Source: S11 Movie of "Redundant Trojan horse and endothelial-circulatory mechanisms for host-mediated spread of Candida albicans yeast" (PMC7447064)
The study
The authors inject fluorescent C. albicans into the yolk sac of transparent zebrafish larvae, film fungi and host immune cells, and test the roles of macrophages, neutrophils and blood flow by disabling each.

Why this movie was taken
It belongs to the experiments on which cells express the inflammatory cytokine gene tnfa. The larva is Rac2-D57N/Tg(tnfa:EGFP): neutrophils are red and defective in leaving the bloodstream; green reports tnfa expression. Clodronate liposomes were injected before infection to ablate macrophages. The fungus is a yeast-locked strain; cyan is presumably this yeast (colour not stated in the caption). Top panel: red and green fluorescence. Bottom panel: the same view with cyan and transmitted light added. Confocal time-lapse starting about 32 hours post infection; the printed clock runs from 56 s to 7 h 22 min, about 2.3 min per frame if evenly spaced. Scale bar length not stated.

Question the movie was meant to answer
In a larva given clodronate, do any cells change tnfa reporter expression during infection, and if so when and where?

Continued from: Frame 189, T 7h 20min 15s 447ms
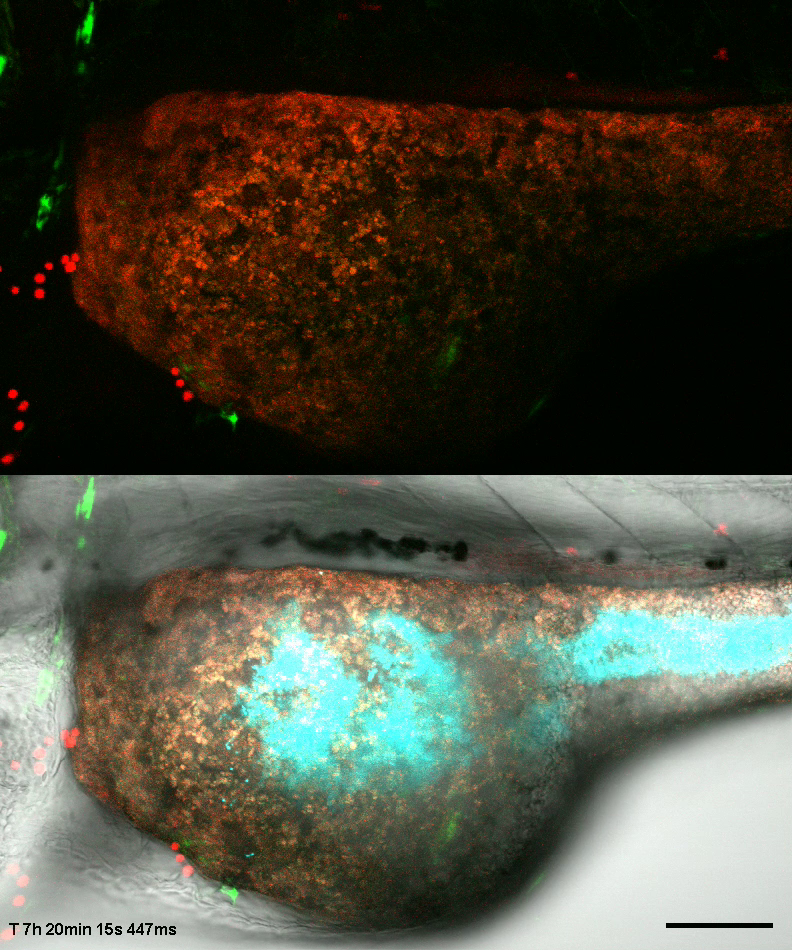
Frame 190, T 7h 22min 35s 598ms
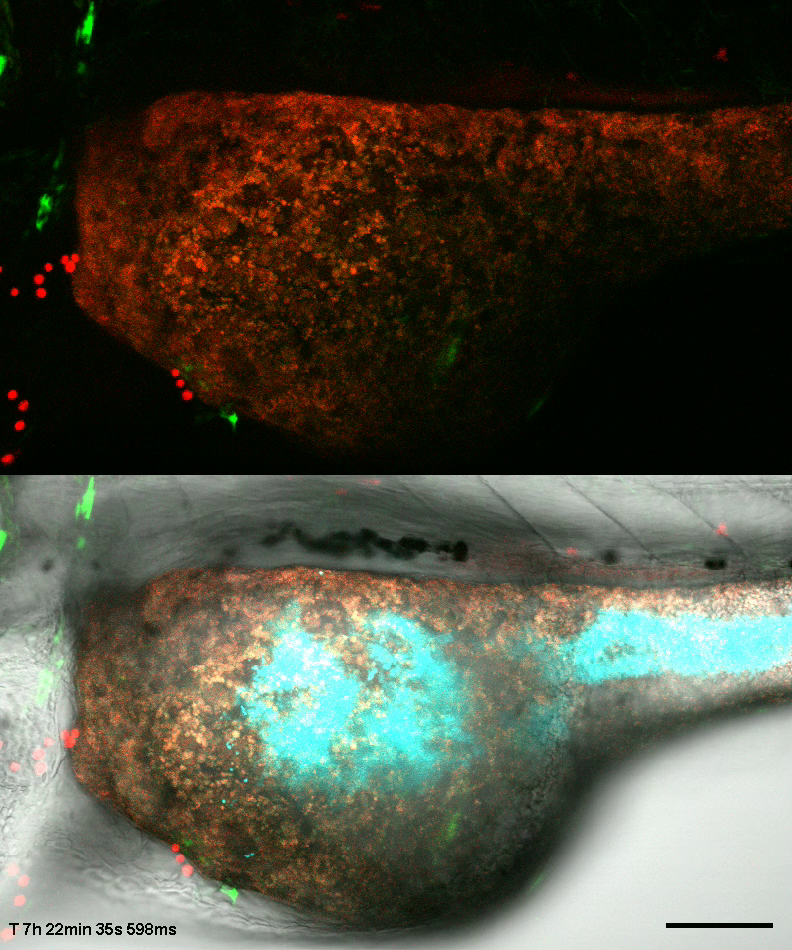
The system does not visibly change in these last two minutes. The tnfa-positive cells at the front margin and along the lower yolk keep their positions and signal, and the one beside the three neutrophils holds its short processes. Two minutes is too short for new GFP to build up, so this only confirms the state already reached. The neutrophils stay rounded and in place, away from the main mass. The loose yeast specks at the mass's lower front persist with only slight shifts, which cannot separate budding from movement.

For the movie's question, tnfa-expressing cells were present from the start, and no previously negative cell clearly switched on in over seven hours beside a large yeast population. In the companion larva of the same line given control liposomes, one bright clump at the yeast becomes about a dozen bright cells and fragments around it over a similar time, while its front-margin and lower-yolk patches stay put. The contrast fits loss of macrophages removing the responders, and suggests that many of the positive cells here are background. Macrophages carry no marker, however, and one larva of each kind cannot exclude an earlier, already finished response.

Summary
Yeast-locked *C. albicans*, presumed from its marker, occupies the yolk while tnfa-expressing cells and neutrophils remain mostly at its margins. The main mass does not grow in this plane: its dense area shrinks by about a third over seven hours, its lower edge blurs and its cleft deepens, while the tongue's area more than doubles. Their combined footprint changes by only about 5%, so redistribution accounts for the pattern without needing much net growth. The tongue surges by 12 min as the larva settles, extends again by 1 h 43 min, and retreats mostly between 1 h 53 min and 2 h 12 min. From a little after 3 h it advances steadily, and its tip leaves the field before 7 h 20 min. A detached yeast spot ahead of it moves the same way. Yolk granules beside the tongue hardly move, so transport must be local or deep, and focus shifts probably explain part of the reversal.

Neutrophils stay mostly rounded. Two travel beneath the yolk before 1 h 30 min, a third appears beside them at about 2 h 21 min, and another lodges in the trunk near 2 h. None visibly reaches the main mass, consistent with defective Rac2. Cells with tnfa signal reshape in place without visibly taking up yeast.

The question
No previously negative cell clearly switches on tnfa. Reporter-positive cells already line the front margin and lower yolk at 56 s and most remain at 7 h 22 min. The cell below the mass dims by 1 h 43 min, brightens near 3 h and fades from about 4 h. The rearmost lower-yolk cell loses about two-thirds of its signal between about 1 h 45 min and 4 h 30 min. Changes of shape or depth explain the first at least as well as altered transcription, because GFP is long-lived.

In the companion control-liposome larva, tnfa-positive cells multiply around the yeast over a similar time, from one bright clump to about a dozen cells and fragments, while static patches at the front margin and lower yolk resemble those seen here. So the response that appears beside yeast when macrophages are left intact is absent in this larva, and much of the signal present is probably background. The movie cannot show when the reporter came on or which cells express it, and it is a single larva. Yolk autofluorescence could hide weak GFP.

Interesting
1. The yeast tongue reverses, then advances again, while yolk granules just above it barely move. Local flow could disperse yeast without hyphae or host-cell carriage, and changes of depth could mimic it. I am confident of the late advance, less of the reversal and its cause. Inert beads co-injected with yeast, imaged in full depth, would separate transport from budding and focus.

2. Two neutrophils move about nine-tenths of a scale bar or more in 10 to 15 minutes, then stop beside a tnfa-positive cell. That is far slower than free blood flow, so they may drift, roll or crawl, and that cell may retain them. Confidence is high for the movement and low for mechanism and retention; a vessel marker, faster imaging and a temporary heart block would test both.

3. Some tnfa-positive cells repeatedly reshape but stay put, even just below a large yeast mass. They could be surviving macrophages or tissue-resident non-immune cells, perhaps separated from the yeast by the yolk membrane. Similar static patches in a larva with macrophages left intact favour residents. I am confident they stay put and unsure of their identity. A macrophage marker combined with tnfa:EGFP, with and without clodronate and infection, would test this.

